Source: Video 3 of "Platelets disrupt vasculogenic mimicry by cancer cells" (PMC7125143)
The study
Vasculogenic mimicry (VM) is the formation of vessel-like structures by cancer cells themselves, without endothelial cells. The authors culture human melanoma and breast cancer lines on a layer of extracellular matrix gel, without or with washed, unstimulated platelets from healthy donors, and test what platelets do to VM; they also use mouse tumour models.

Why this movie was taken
It is one of three live recordings of human C32 melanoma cells in the VM assay, without platelets or with platelets at cancer cell:platelet ratios given as 1:5 and 1:20 (the methods also list 1:2). The caption does not say which video is which; from the file order this is probably the 1:20 condition, but that is unsure. Single greyscale panel, no fluorescent marker described, filmed on a CV100 disk confocal microscope over 8 hours (96 frames; interval not stated). No clock or scale bar is visible in the frames shown.

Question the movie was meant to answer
How do C32 cells arrange themselves on the matrix over several hours in this condition, and does the number of platelets present make any difference?

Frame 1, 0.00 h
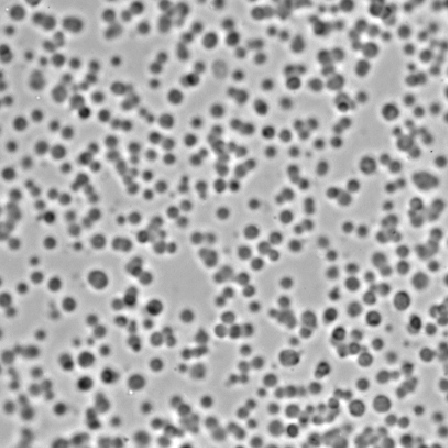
C32 melanoma cells have just settled on a layer of extracellular matrix gel and have not yet begun to build anything. Nearly every cell is round and smooth-edged, as expected soon after detachment and seeding, before integrin adhesions and actin protrusions have spread it on the gel. The cells lie singly or in short chains and small clumps, with irregular bare patches of matrix between them; these contacts probably reflect chance settling or incomplete dissociation rather than organised assembly. Cell diameters vary widely, and the largest may be polyploid cells or unresolved doublets.

In other work, C32 cells alone formed multicellular networks on basement-membrane gel within 6 h, and bound laminin through integrin α3; they showed no surface VE-cadherin, although that protein supports vasculogenic mimicry in some other melanoma lines (PMC8254274). Endothelial cells building similar networks pull and gather the matrix with actomyosin force (PMC6327038), so traction is a plausible engine here too.

The experiment asks whether resting platelets change that behaviour, through contact or released factors such as TGF-β. The platelet ratio of this recording is not stated, and at 2–3 µm and unlabelled, platelets cannot be identified confidently here. The starting state is therefore a dense, unconnected population with ample neighbours within reach for network formation.

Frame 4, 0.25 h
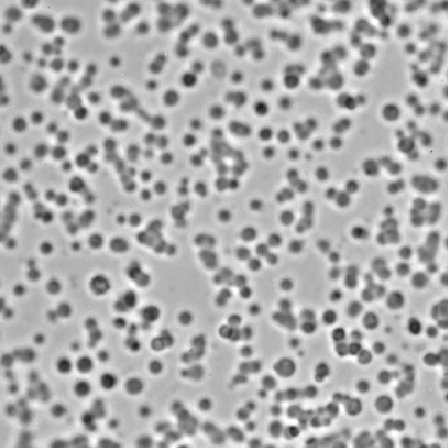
The melanoma cells have begun to stick to their nearest neighbours, turning chance contacts into closer junctions, while most isolated cells stay round. Several beaded groups now have smoother, shared outlines: a row of separate cells in the upper left has become a nearly continuous short cord with a narrow bridge, and pairs elsewhere have closed into single ovals. These changes build up over successive frames, so they are more than focus flicker.

The likely cause is adhesion receptors engaging at the contacts, perhaps cadherins other than VE-cadherin, which was not found on the surface of C32 cells (PMC8254274), while cortical actomyosin pulls the cells together. Early spreading and traction through the soft gel could also contribute, as could late settling where cells overlap.

Assembly is still local. The large bare patches keep their general outlines, and no cords yet enclose them as a network. Tightening within 15 minutes suggests that pre-existing surface proteins suffice, but this single condition cannot say whether platelets help.

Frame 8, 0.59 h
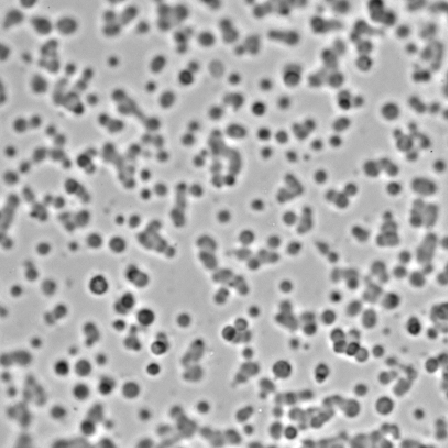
The melanoma cells are moving from sticking together to reshaping, with a few beginning to polarise. Left of centre, a short row of small cells and a neighbouring clump close their gap by about 0.4 h and smooth into one rod by 0.5 h, whose tip now almost touches another cell. Nearby, one side of a ring-like group changes from beads into a continuous band around a small central gap. The narrow-bridged cord shortens slightly, consistent with actomyosin tension along it.

Near the centre, a loose cluster of separate cells draws together into one irregular row. To its right, a single cell becomes pointed toward bare matrix, the clearest sign of polarity so far. This is probably early actin-driven protrusion with integrin grip, which would let cells reach and pull on partners they do not yet touch.

Most single cells remain round and the large bare areas persist, so joining is still short-range. Platelet involvement remains unresolved.

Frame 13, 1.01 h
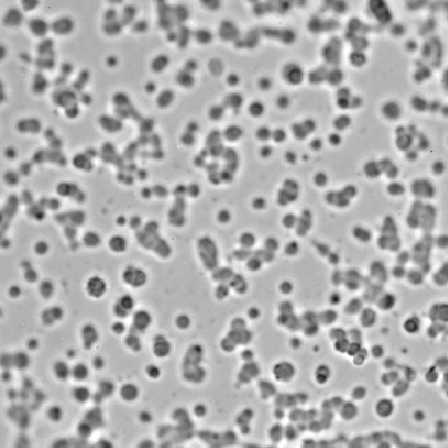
The melanoma cells are now joining their small groups to one another, a step up from pairing. In the upper left, the narrow-bridged cord, the cells below its tip and a neighbouring clump were separate at 0.59 h; a lone cell between them is drawn in by about 0.7 h, and by 0.84 h they form one branched chain. Near the top, a rod meets the adjacent clump to make a longer cord.

Elsewhere the cells compact: two lobes left of centre merge into a smooth oval, and pairs become short rods. Adhesion strengthening at contacts and actomyosin contraction would explain both outcomes, with bridges between groups probably determining whether they elongate or ball up. Pull transmitted through the gel may bring separated cells together.

The ring-like group shortens and its gap partly closes, so it too is compacting. The pointed cell right of centre keeps its taper, but few other cells polarise, and the large bare areas remain unbridged.

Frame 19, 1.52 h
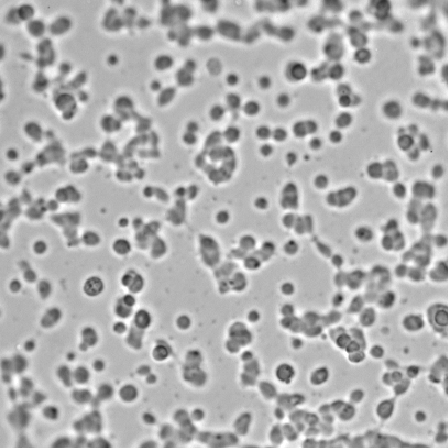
The melanoma cells are starting to bridge gaps with protrusions as well as by closing up on touching neighbours. The pointed cell right of centre is the clearest case: its thin process gradually reaches the small cluster ahead, which widens toward it, and by about 1.35–1.43 h the two appear to meet. With the round cell behind it, the pointed cell now forms a slender strand along the edge of a bare patch. Actin-driven extension with integrin grip on the gel probably carries the tip, and traction may draw the cluster in.

A stacked clump at lower right also becomes pointed toward the adjacent chain, and a round cell below it turns teardrop-shaped toward its neighbours.

Compaction remains commoner. The group above and left of centre tightens into a ring around a small gap, too small to count as a network mesh, while other clumps become smooth ovals. Many singles stay round, no large mesh has closed, and a platelet effect cannot be judged.

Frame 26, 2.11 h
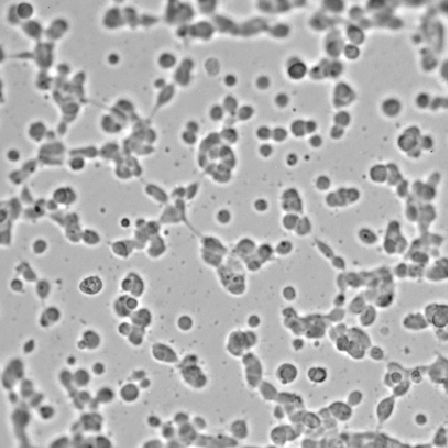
The melanoma cells have moved into long-range bridging: groups now throw thin processes across bare gel and connect with partners several cell diameters away. Left of centre, a small clump sends out a process that is barely visible at 1.5 h and reaches the oval cluster below it by about 1.8 h; its base then broadens into a triangle, suggesting a bridge under tension. In the upper left, two more processes reach the branched cluster above that triangle, one from a neighbouring clump and one from a newly spindle-shaped cell. Actin-driven tips gripping the matrix probably explain this, perhaps guided by matrix strained by pulling cells.

Bridges can fail: the strand right of centre reported earlier now ends short of its cluster, which rounded up at about 1.9 h, so that contact was transient or never firm. The ring-like group's gap has shrunk to a small remnant, consistent with compaction rather than a lumen or mesh.

Many singles, especially in the upper right, stay round, so competence or local stimulation is uneven. Platelet involvement remains untestable here.

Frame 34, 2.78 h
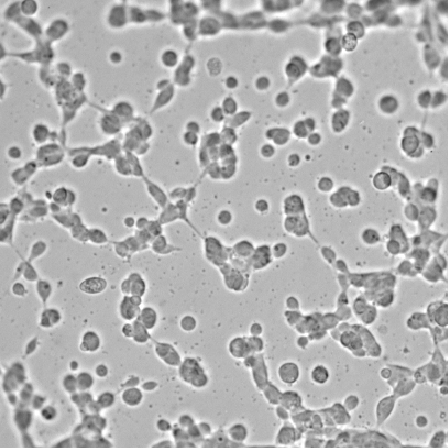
The melanoma cells are now linking separate bridges into a connected network. Left of centre, the upper cluster, a spindle-shaped cell, the triangular cell and the oval cluster beyond become one continuous cord by about 2.5 h, and by 2.78 h the ring-like central cluster is tied to the same triangular junction by a thin thread. In the upper left, a clump stretches a tapered process down to the cord below, apparently enclosing the first small empty mesh.

Right of centre, the failed contact is being rebuilt from the other side: the clump extends its own process toward the strand by about 2.3 h, pulls back by about 2.5 h, then reaches the strand again by 2.78 h. Meanwhile, the strand's other end joins the neighbouring sheet. This extend-and-retract behaviour suggests actin-driven probing, with contacts kept only if adhesion withstands actomyosin pull; strained matrix may guide the second attempt.

Clusters move little while the links between them lengthen or tighten, so they probably act as anchoring nodes. Many singles remain round and large bare patches stay open. The platelet contribution is still unresolved.

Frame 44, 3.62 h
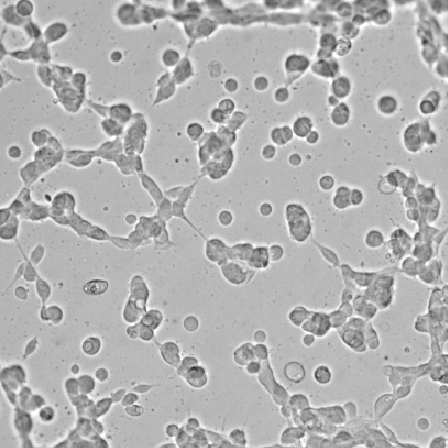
The melanoma network is being remodelled: long cords close a large mesh while weaker bridges are lost. On the left, the lower cord joins the central cluster and the gap at its other end fills, so by about 3.4 h cells enclose a large bare patch. The links also become broader and smoother, probably because adhesion and actomyosin tension recruit cells into them.

The smaller mesh above it was short-lived: the clump's downward process is gone by 2.95 h and the clump has rounded off. The spindle-shaped cell's thread to the upper cluster parts by about 2.9 h, and in the upper right a thin thread between two groups shortens and is lost by 3.62 h. Probably, thin contacts detach or retract when pull exceeds adhesion. The rebuilt link right of centre nearly follows: it thins almost to nothing at about 3.1–3.3 h, then becomes a continuous thread by 3.45 h as its clump compacts into an oval.

Two round cells, one isolated near the lower cords and one beside the right-hand chain, turn pale and thin-rimmed. Height relative to a drifting focal plane explains this better than dying, so their health cannot be judged. Whether platelets affect any of this cannot be told.

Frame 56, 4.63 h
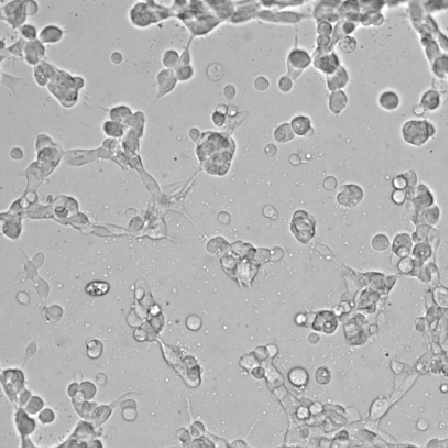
The melanoma cells are now mostly tightening what they have built. The large left-hand mesh stays closed, but its lower cord and junction with the central cluster are drawn into slender strands, so the earlier broadening of links has not continued; these cells are probably being stretched between contracting nodes. The bridge from the triangular junction to the oval group narrows to a faint thread, and the upper-left clump's link to the neighbouring cluster parts by about 4.3 h. The central cluster compacts, and a lobed clump right of centre draws into a rounder ball by 4.63 h, as strengthening adhesion and cortical tension would predict. Below the central junction, the oval group instead flattens and sends points into bare gel, so spreading continues alongside compaction.

Several cells become pale or bright-rimmed, including two round bodies at the tip of the right-hand chain. A gradual focus change alters cells one after another according to their height, so this says little about swelling or death. The fine specks scattered over the gel, visible since about 2 h, could be platelets, debris or gel particles, so they do not show platelet recruitment. Many singles remain round and outside the network.

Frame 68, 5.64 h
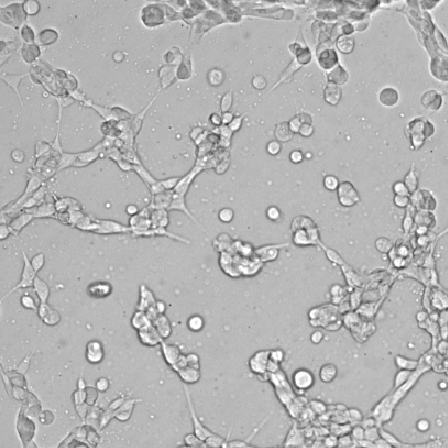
The melanoma cells have swung back from tightening to spreading, and the network gains links while losing an old one. The arm between the central cluster and the junction below, a few thin strands at 4.63 h, thickens from about 4.8 h; the cluster loosens from about 5.1 h and cells at the junction broaden into triangles. Compaction was therefore probably reversible: integrin traction on the gel may now outweigh cell–cell tension, though a continuing focus change exaggerates the broadening.

The long bridge from that junction to the oval cluster, in place since about 1.8 h, parts at about 5.0–5.1 h and its stump shortens, so the left network is cut off from the oval cluster. That cluster's other, pointed arm nearly reaches the clump right of centre.

In the upper left, a clump regains its link to the neighbouring node by about 4.8 h and sends a thinner process down to the left-hand cord by about 5.2–5.5 h, apparently enclosing a new mesh where the earlier one failed. Below, cells near the bottom extend a long process up to the two-lobed group by about 5.3 h.

Most round cells now look bright, as expected from the drift in focus. Many singles remain unlinked, and platelet effects stay unresolved.

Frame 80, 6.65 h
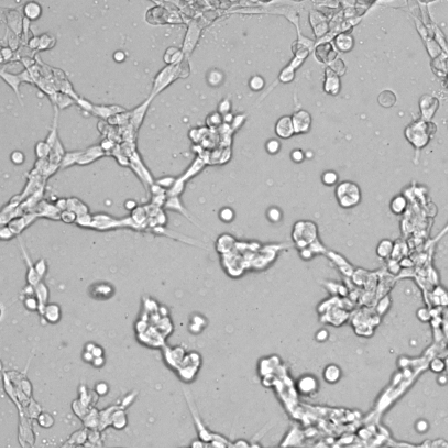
The melanoma cells are turning thin bridges into multicellular cords, so the network becomes sturdier as well as wider. Near the top, the clump above the upper-left node spreads along its links until, by about 6.3–6.5 h, a broad cord joins that node to the upper sheet. The bridge that closed the new upper-left mesh also persists as cells thicken its lower end. Early protrusions probably serve as tracks: cells crawl in, and more adhesion lets the link bear tension.

A new long link also forms: the rod near the top and a pointed cell on the central cluster grow thin processes toward each other across bare gel, and these meet by about 6.2–6.3 h. The left network sends another long process from its lower junction almost to the oval cluster, whose own arm still has no firm link to the clump right of centre. Unlinked groups compact instead; one small cluster rounds into two balls.

Two free bodies become lobed. One was already compound and shows four pieces by about 6.2–6.4 h; the other, a single sphere, becomes two similar lobes between 6.40 and 6.48 h. Cell division would fit the second, but blebbing or a clump rearranging cannot be excluded. Platelet effects stay unresolved.

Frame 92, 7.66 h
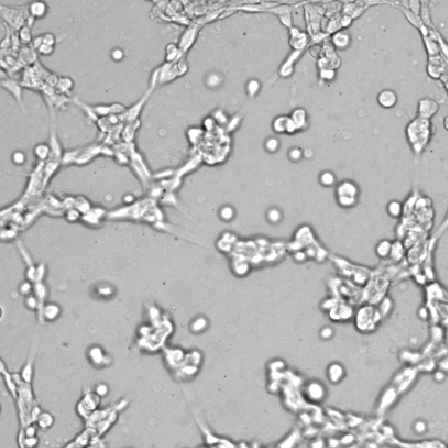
The melanoma cells are now linking the network's larger parts, and a successful contact quickly becomes a cord. The central oval cluster's arm touches the clump right of centre by about 6.8–7.0 h, and cells then fill the bridge while the clump is drawn toward it into a triangle. This supports the sequence of protrusion, adhesion, tension and recruitment. The left network's long process still shows no firm contact with the oval cluster, so the connection lost at about 5 h has not been restored. Near the top, the thread between the rod and the central cluster persists but stays thin, and a round cell beside it shifts onto its line and turns teardrop-shaped from about 7.3–7.5 h, probably pulled by adhesion to it.

Links also give way: the cord between the upper-left sheet and its node thins as neighbouring cells round up, suggesting contraction.

The two lobed bodies lose their clear subdivisions by about 7.2–7.5 h, the second ending as an elongated oval. Blurring from the moving focus contributes, so division, reversible blebbing and regrouping all remain possible. Platelet effects remain unresolved.

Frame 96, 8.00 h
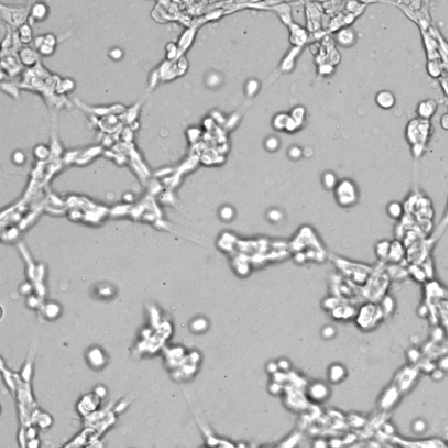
The melanoma cells end the recording still remodelling, mostly by consolidating links they already have. Near the top, the rod's rounded tip tapers into the faint thread, and the cell at the other end stretches along it toward the rod. This strengthens the case for a real connection carrying tension between the upper sheet and the central cluster. The bridge from the oval cluster to the right-hand clump also holds its stretched, triangular form.

Lower right, a fine thread becomes clearer from about 7.83 h between the clump's underside and the neighbouring cord, where a cell at the cord's edge rounds up. It may be a new probing protrusion or one left by retraction. Cells at the free tip of the bottom mass also separate into round lobes, so rounding continues where no partner provides counter-pull.

The left process still falls short of the oval cluster, and many singles remain round. Eight hours thus yields a partial network of meshes and cords; only comparison with the other conditions can show whether platelet number matters.

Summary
C32 cells build a partial network by combining cell–cell adhesion, protrusion and, probably, actomyosin traction on the gel. At 0.00 h they are round and mostly separate. By 1.01 h neighbours have gathered into rods, chains and compact clumps. From about 1.5 h cells become tapered, and by 1.8–2.8 h clumps throw processes across bare gel, joining some into cords. The large left-hand mesh closes by about 3.4 h. Weak bridges fail, and clumps tighten until about 4.6 h; renewed spreading from about 4.8–5.1 h loosens the central cluster and adds an upper-left mesh, but the bridge from the left network to the oval cluster, in place since about 1.8 h, parts at about 5 h and is not restored. After 6 h cells thicken successful bridges into multicellular cords, a long thread ties the upper sheet to the central cluster by about 6.3 h, and the oval cluster joins the right-hand clump by about 7 h. At 8.00 h cords and meshes coexist with unlinked clumps and round single cells, so assembly is incomplete and still changing. Adhesion and tension are inferred from shape; a drift in focus turns cells from dark to bright one after another, so brightness does not report their health.

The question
Partly. This movie shows dispersed cells at 0.00 h, clusters at 1.01 h, bridges by 2.78 h and closed meshes at 5.64 h that persist at 8.00 h. Beside its two sister recordings it is intermediate: at 8 h the largest connected piece holds about a third of the cell-covered area here, nearly all of it in Video 2, which has a continuous network, and about 15% in Video 1, where cells stay round in separate clumps. Fine specks on bare gel are densest in Video 1, fewer here and fewest in Video 2, although focus affects such counts. If the specks are mostly platelets, more platelets go with less network, and this would be the 1:5 condition rather than 1:20. C32 cells alone are known to form such networks within 6 h (PMC8254274), which also makes Video 1 an unlikely platelet-free control. This reading conflicts with the simple file order, rests on one field per condition and needs confirmed labels, a platelet marker and replicate wells scored blind. The frames show no lumen or flow, so they demonstrate network-like assembly, not functional vessels.

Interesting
First, many isolated cells stay round and almost stationary, including one between the central clusters that moves less than a cell diameter in eight hours, while cells in groups spread and elongate. Contact may license spreading, but it is not sufficient: in Video 1 touching cells also stay round. Poor attachment, ill health or platelet signals are alternatives. Sparse seeding, a viability dye and blocking integrin α3, which C32 cells use to bind laminin (PMC8254274), would test it.

Second, bridges seem to mature by trial: the strand right of centre loses its contact, is met again by 2.78 h, nearly fails at 3.1–3.3 h and is continuous by 3.45 h, while other links, one more than three hours old, vanish. Adhesion that survives tension may select links. I am confident in the sequence, less in the mechanism; laser cutting of bridges, myosin inhibition and bead-based gel strain maps would test it.

Third, the central cluster compacts, then spreads after about 4.8–5.1 h. Traction may overtake cohesion, perhaps through matrix remodelling. Confidence is moderate because focus also changes; z-stacks with labelled actin and matrix, plus protease inhibition, would help.

